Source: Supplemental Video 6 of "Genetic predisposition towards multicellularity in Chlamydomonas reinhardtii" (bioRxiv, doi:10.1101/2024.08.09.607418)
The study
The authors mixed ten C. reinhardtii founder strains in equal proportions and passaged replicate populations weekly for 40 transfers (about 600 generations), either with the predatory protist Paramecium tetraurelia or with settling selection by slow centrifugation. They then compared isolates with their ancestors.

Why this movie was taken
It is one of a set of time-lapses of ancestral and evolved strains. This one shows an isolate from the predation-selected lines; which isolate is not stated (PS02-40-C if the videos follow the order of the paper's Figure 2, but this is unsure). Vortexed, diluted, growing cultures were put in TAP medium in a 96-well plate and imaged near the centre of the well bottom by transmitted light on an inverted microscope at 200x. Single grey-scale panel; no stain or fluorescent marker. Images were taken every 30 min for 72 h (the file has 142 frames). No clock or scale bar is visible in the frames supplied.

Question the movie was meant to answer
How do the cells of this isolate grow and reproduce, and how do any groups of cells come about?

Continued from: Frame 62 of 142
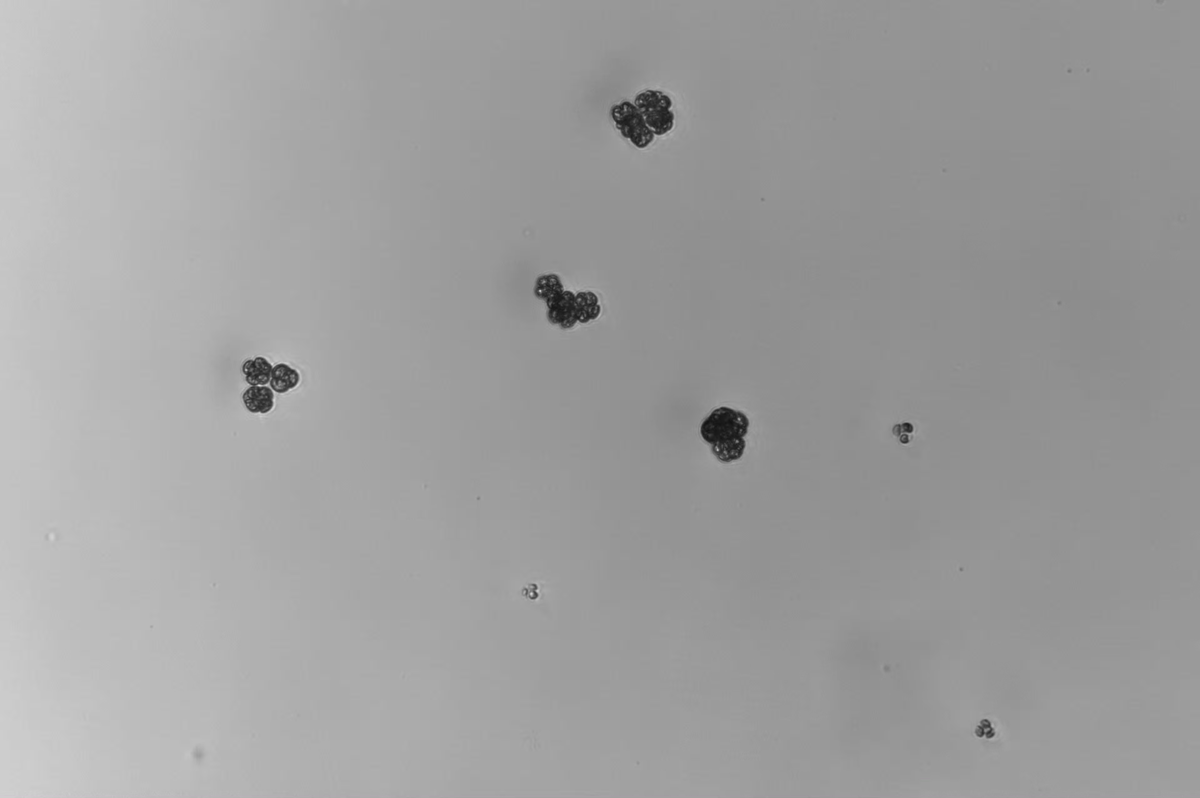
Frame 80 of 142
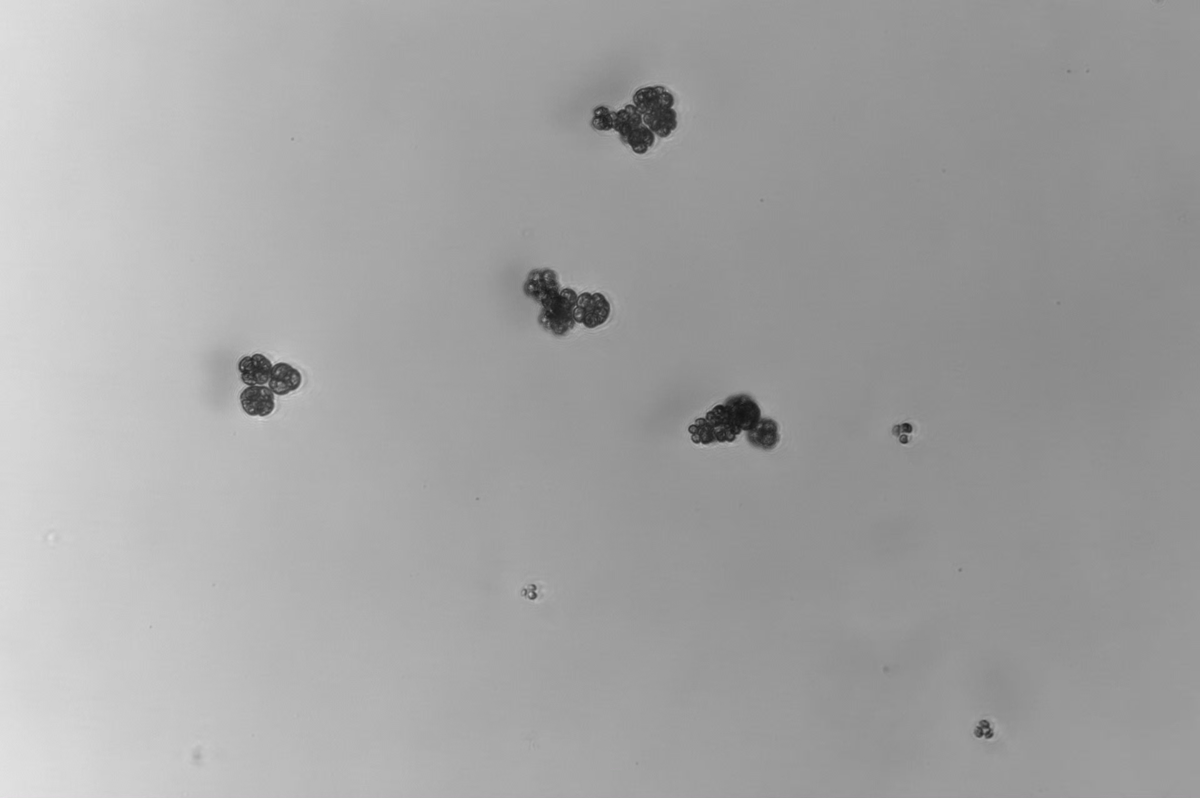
The compact group is opening into a lobed, branching cluster, and one large cell at its edge divides as it does so. At 31.5 h a smooth, rounded body about as large as a trio founder protrudes on the side facing away from the small three-celled group. It shows internal partitions by 32 h and by about 35 h is a cluster of several small, distinct cells, which stay attached. This is probably a mother that had been hidden in the mass and now undergoes multiple fission. The earlier lower lobe swings out on the opposite side and is joined only narrowly by 39.5 h. Probably a confining wall gave way in stages, while residual wall or matrix still links the daughters; some tilting may add to the change, since the outer lobe is blurred.

In the uppermost group, the pale outer cell that had partitioned by 30.5 h becomes a tight packet of small daughters, and between 32 and 33 h this whole packet shifts outward. It remains on a slender neck 6 h later, so a clonal packet moves as a unit. Such necks are plausible breakage points, but nothing has clearly detached.

The trio's knots widen by about a tenth and two become rounder, consistent with daughters filling a shared envelope, now about 30 h after cleavage. The three smallest groups remain unchanged.

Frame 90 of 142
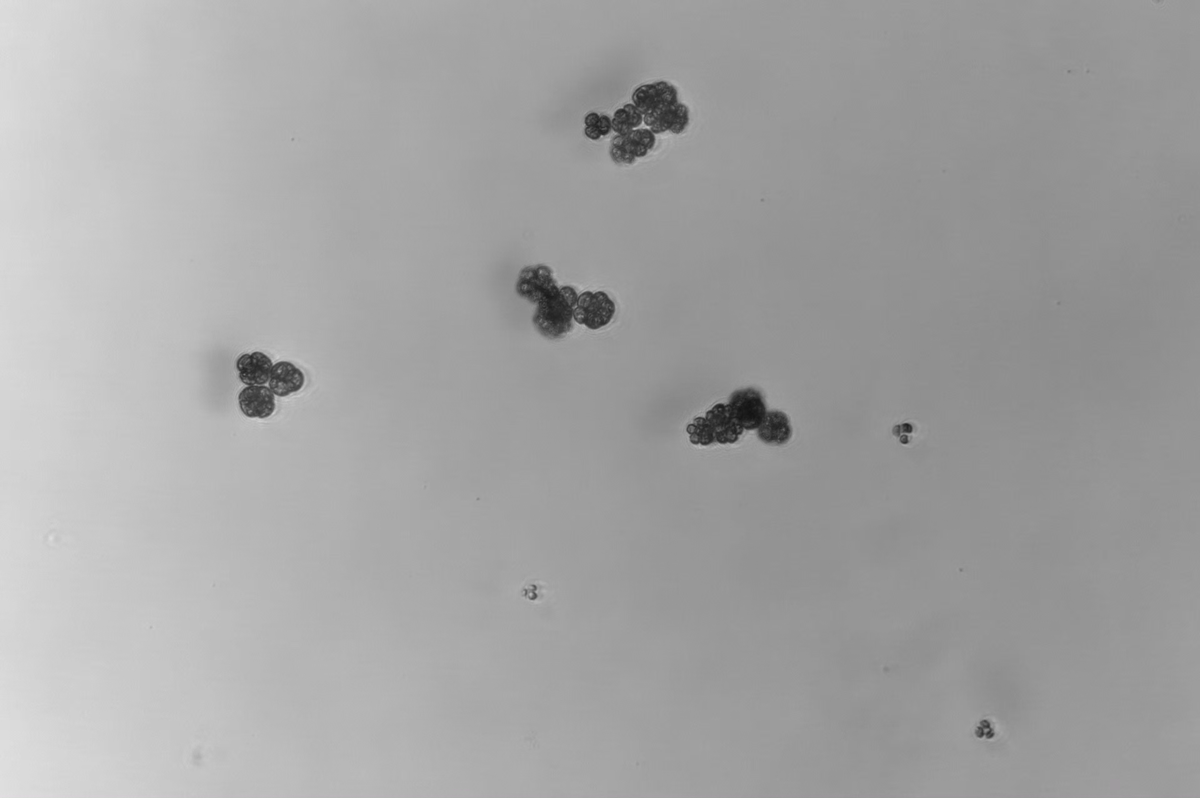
The uppermost group is restructuring by yielding suddenly rather than spreading smoothly. It holds its shape from 39.5 to 43.5 h while growing a few percent, then by the next image at 44 h its lower lobe has swung outward, a gap has opened between that lobe and the neck cells, and the main mass has shifted the other way. This pattern suggests that growth slowly loads a wall remnant or matrix link until it gives way. The lobe still seems joined near the main mass. The small outer packet has turned and now barely touches the neck, so it may be only weakly held or already separated, but it has not moved away.

In the compact group, the outer lobe instead creeps outward steadily and swells while still attached; the group's span grows by about 15% over the 5 h. The neighbouring group also widens, and its lower cells blur and darken, probably because growth is stacking cells out of the focal plane.

The trio's knots stay intact and widen only slightly, by about 6%. The three smallest groups do not grow.

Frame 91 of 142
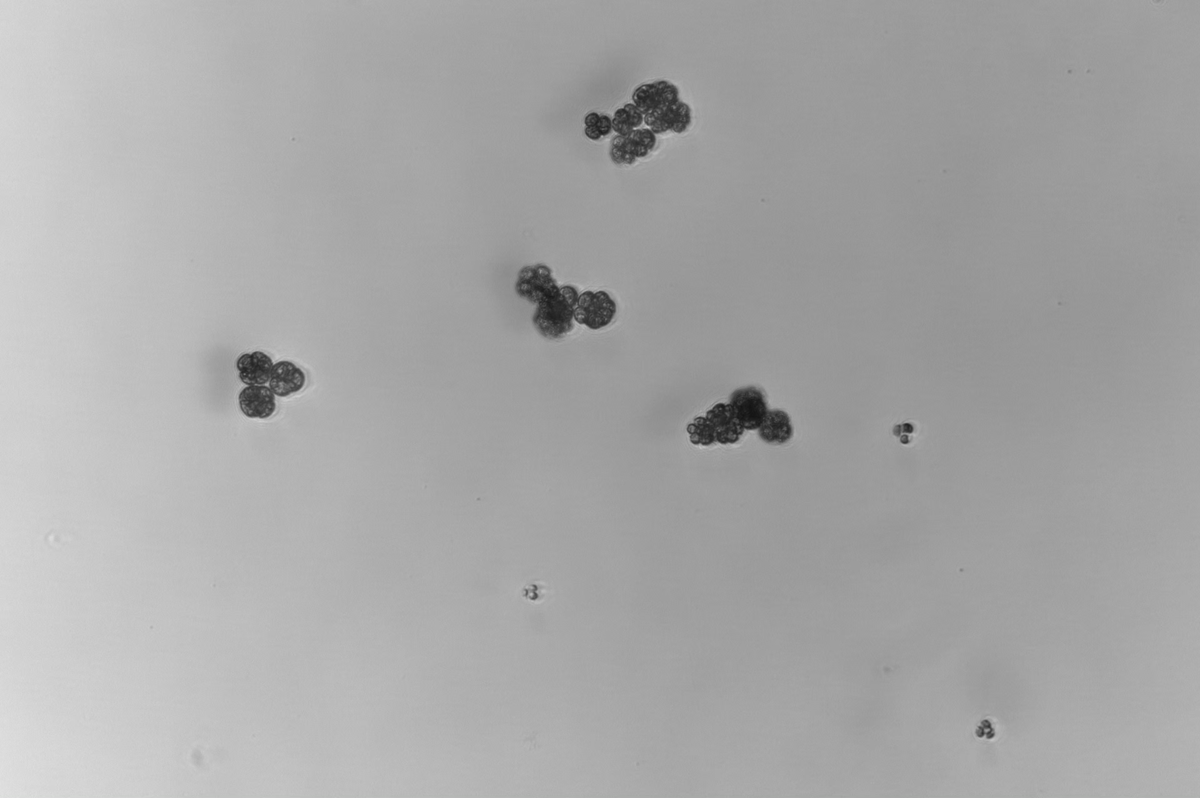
The groups show no clear division, release or merging over this half hour, so the uppermost group has settled into its new shape after the sudden shift near 44 h. At 45 h its lower lobe remains swung out beside the open gap, and the main mass moves hardly at all. This fits a restraint giving way and the lobes then resting at a new equilibrium while slow growth continues.

The small outer cluster keeps its position and orientation beside the neck. Swimming daughters would probably have left, so its cells are probably non-motile, but staying put does not show attachment: a detached cluster could simply rest on the well bottom.

The compact group's outer lobe and the trio's knots also stay in place. The small three-celled group beside the compact one still does not grow and keeps its one paler cell, which adds little to choosing between arrest and death.

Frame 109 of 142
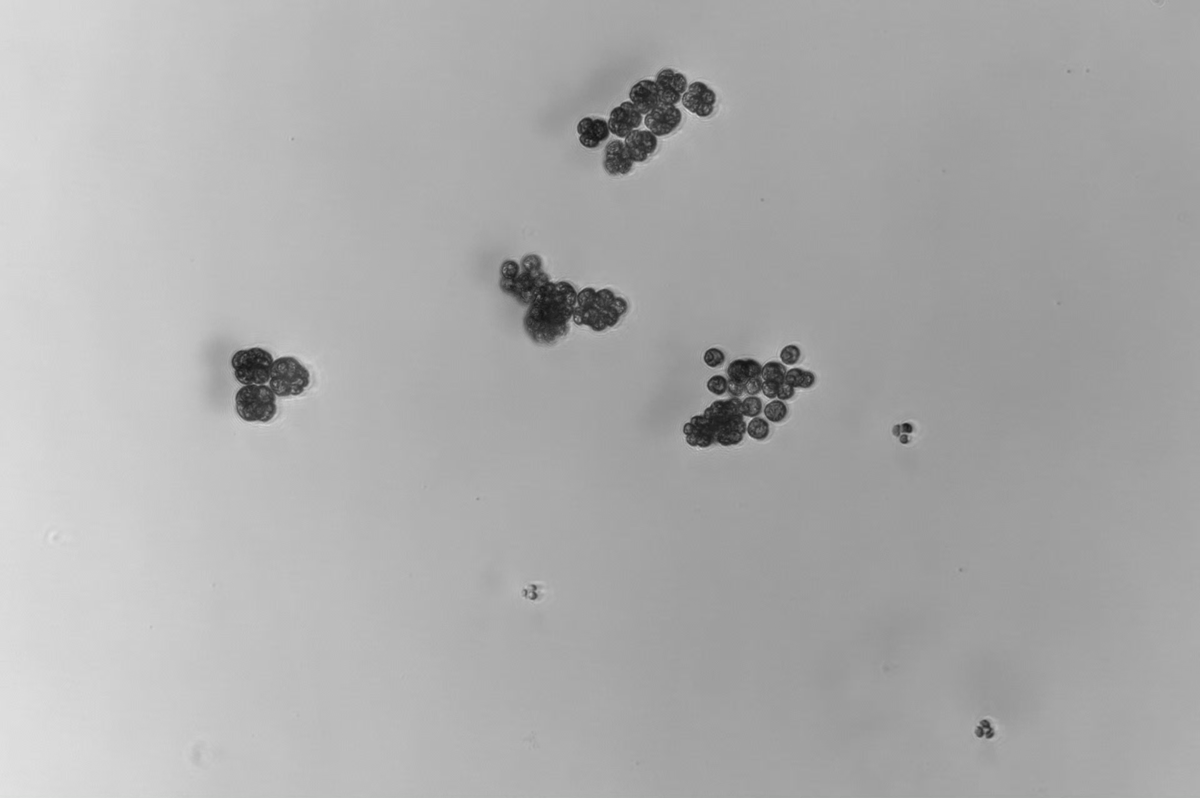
The compact group now breaks up in stages and loosens its first cells, so separation in this isolate is greatly delayed rather than wholly blocked. Between 47.5 and 49 h its two large rounded clusters swing away from the older chain, exposing about four single cells between them, each about as wide as a trio founder. The clusters hold their shape until 52.5 h; one cell slips out by 53 h, and by 54 h both have opened into smaller clumps and distinct round cells, a few with clear gaps around them. Such abrupt opening favours rupture of a shared mother wall, by growth pressure or late hatching enzyme, over matrix alone. The loose cells remain nearby, so they are probably non-motile. Unseen matrix could still tether them: in an earlier Paramecium-evolved strain, cells that separated but kept fixed gaps were read as held by matrix or mother wall (PMC6382799).

The neighbouring group's outer lobe loosens into round cells by 49.5 h, and its opposite lobe loses its smooth outline by 53 h. The uppermost group spreads into distinct rounded knots, suggesting nested clonal packets that separate before their cells do. The trio's knots enlarge slightly but stay closed, so opening is asynchronous. The three smallest groups remain unchanged.

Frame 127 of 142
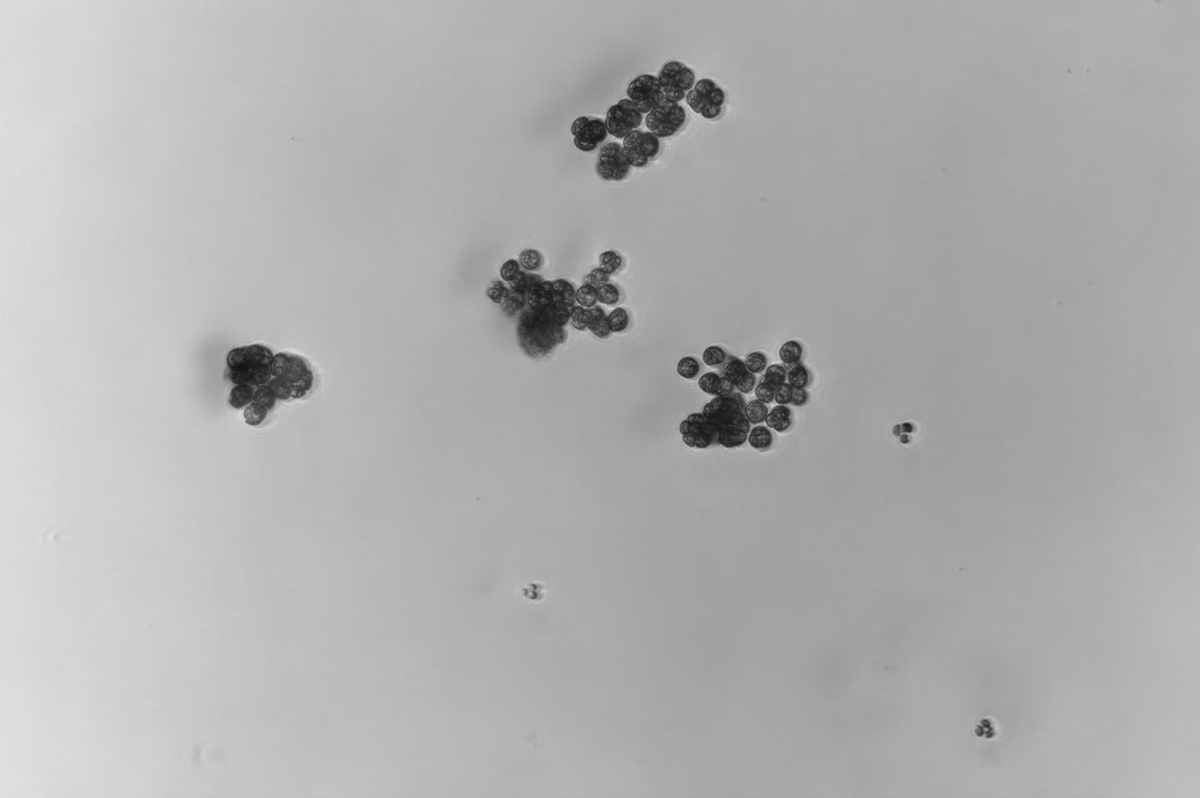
A cell already loosened from the compact group now divides and starts a new group of its own. Still round and set apart at 54 h, it becomes notched by about 56 h and is cleaved by 56.5 h into several daughters, which remain a closed packet at 63 h. A second loose cell beside it stays round but looks internally partitioned by about 61 h. Retention therefore repeats in the next generation, which is how a clonal group can be founded from one cell, although this one has not dispersed. In the neighbouring group, a loosened outer cell also looks lobed from about 62.5 h, probably cleaving.

Older packets keep opening. The trio's lower knot is closed at 60 h and open at 60.5 h, about 52 h after its mother was visibly cleaved, and its cells stay beside the other two knots. Those cells look about as large as the original founders, so the daughters seem to have regrown to roughly mother size inside the packet. The neighbouring group's packed lobe opens between 58 and 59.5 h into round cells, one thrown out of focus. In the compact group, an upper clump spreads by 57 h and a cell shifts outward by 58 h. Such abrupt opening again suggests rupture of a shared wall, though overgrown matrix contacts could also yield.

The uppermost group's packets swell but remain closed. The three smallest groups do not grow.

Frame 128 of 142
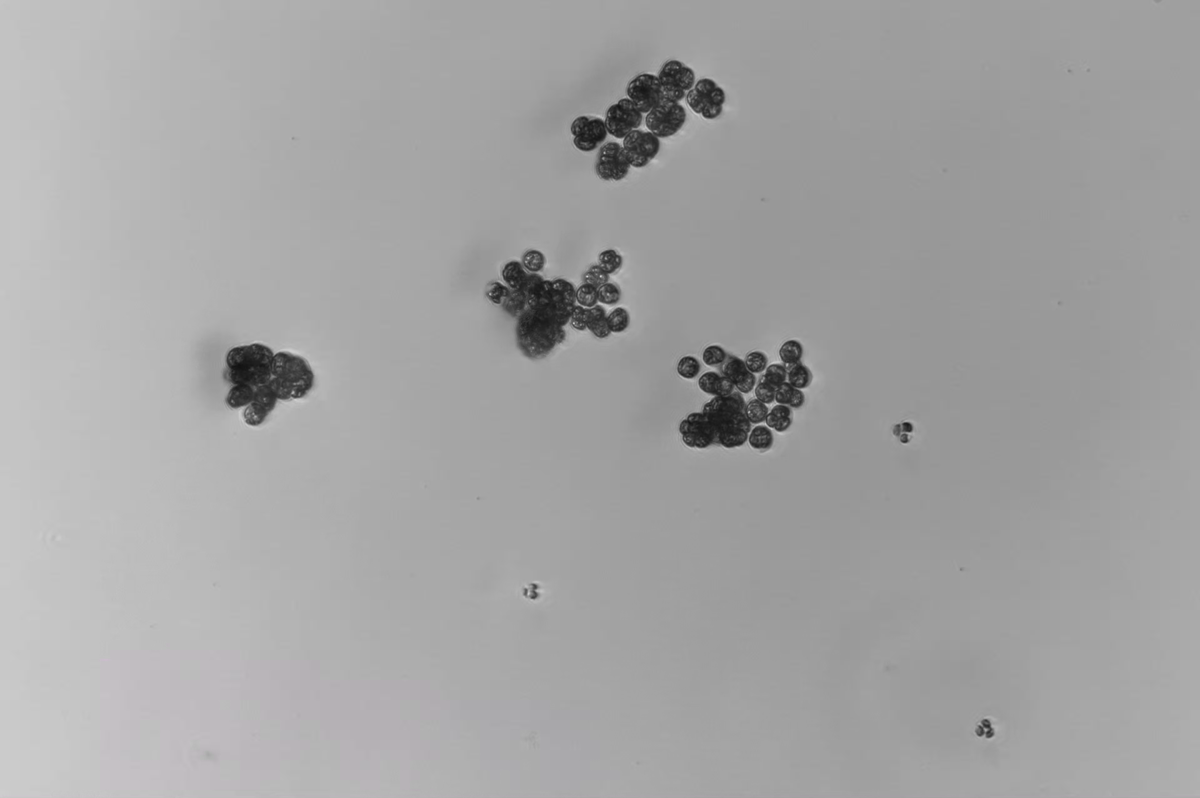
The groups are mostly between openings: over this half hour no packet clearly bursts and no cell leaves or joins a group. In the trio, the cells freed from the lower knot stay beside the two closed knots at 63.5 h, about 3 h after that knot opened. Daughters with working flagella could have swum off by now, so these cells are probably non-motile. Staying put does not show that they are still attached, because loosened cells could simply rest on the well bottom. The trio's silhouette does enlarge by about 5%, against 1% or less in the other groups, so it may be starting to loosen further, though a small focus change adds doubt.

Fission continues in loosened cells. The neighbouring group's outer cell still looks lobed, consistent with cleavage, and the compact group's newly divided cell keeps its daughters together. The uppermost group's rounded packets stay closed. This pause fits the earlier pattern of abrupt opening separated by slow growth. The three smallest groups still do not grow.

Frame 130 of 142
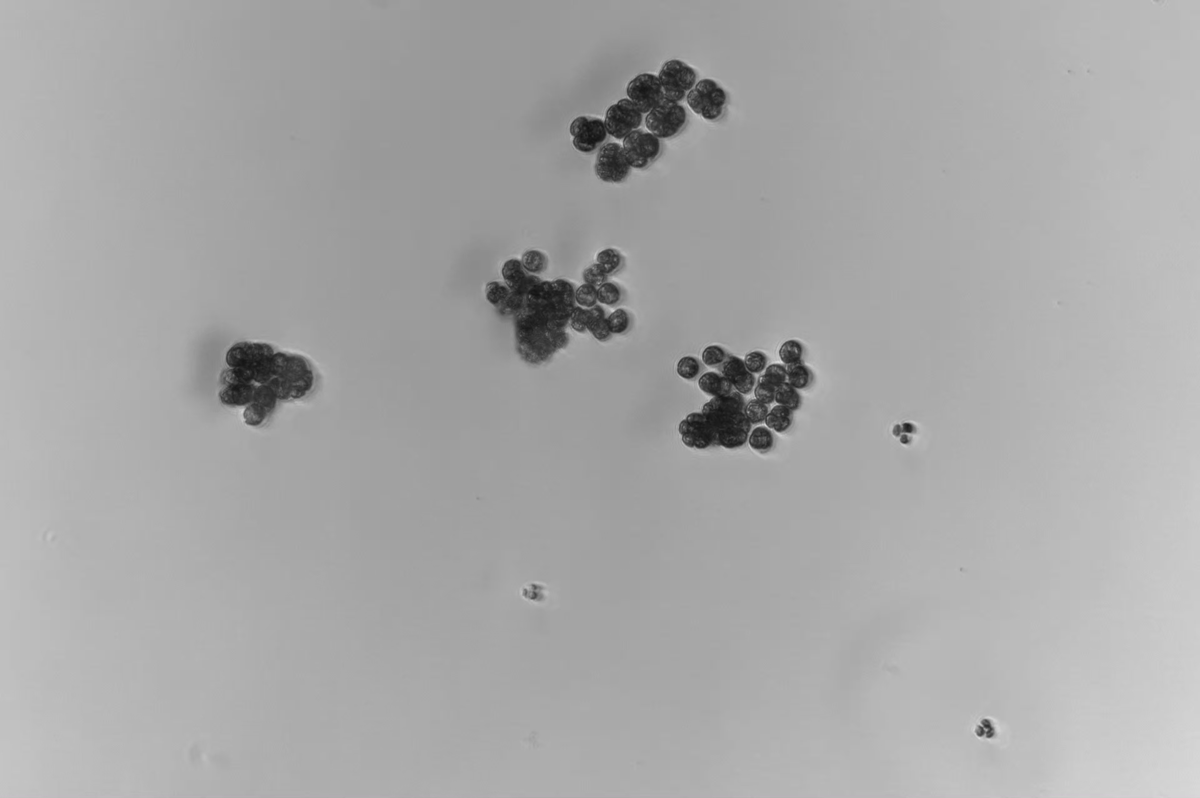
The trio is probably opening further, packet by packet. Its darkest, upper knot was a compact few-lobed mass at 63.5 h. By 64 h smaller rounded cells spread beside it, filling the notch between it and the cells freed earlier, and they hold there at 64.5 h. If so, a second sister packet has given way about 3.5 h after the first opened, some 55 h after its mother was visibly cleaved, which again suggests a long-lived restraint that fails abruptly. Focus also shifts slightly in the last frame, so part of the change could be optical. The knot on the side facing the other groups remains a broad mass.

The neighbouring group's dense lower mass has a bumpier edge and reaches slightly farther out, but the focus shift could explain much of that. The uppermost group's packets stay closed, the compact group's loosened cells keep their places, and no cell disperses. The three smallest groups show no growth.

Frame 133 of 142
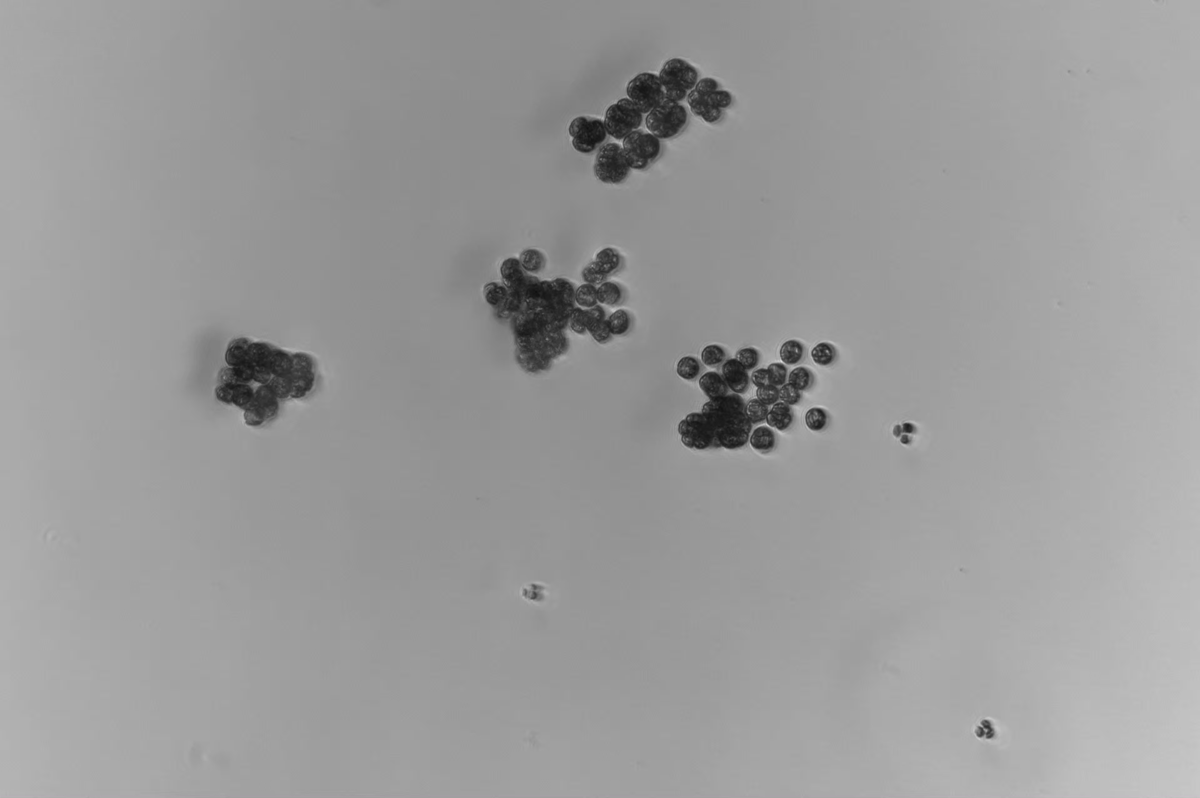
The groups are opening abruptly again, this time in two places, adding to the evidence for restraints that fail one at a time. In the compact group, the already loosened chain holds its arrangement to 65 h. By 65.5 h it has spread, and two cells on the side facing the small three-celled group stand clear of their neighbours by about half a cell width. They stop there through 66 h, so release of stored pressure or elastic recoil explains the move better than swimming. Unseen matrix may still tether them.

The uppermost group's small outer cluster stays rounded until 65.5 h, then within half an hour splays into several distinct cells, as if a shared wall has ruptured. It is the only one of that group's packets clearly to open here, and its daughters still touch.

The trio's outline becomes bumpier by 66 h, including on its broad knot, which may be starting to loosen. The neighbouring group's dense mass bulges slightly, while the three smallest groups do not grow.

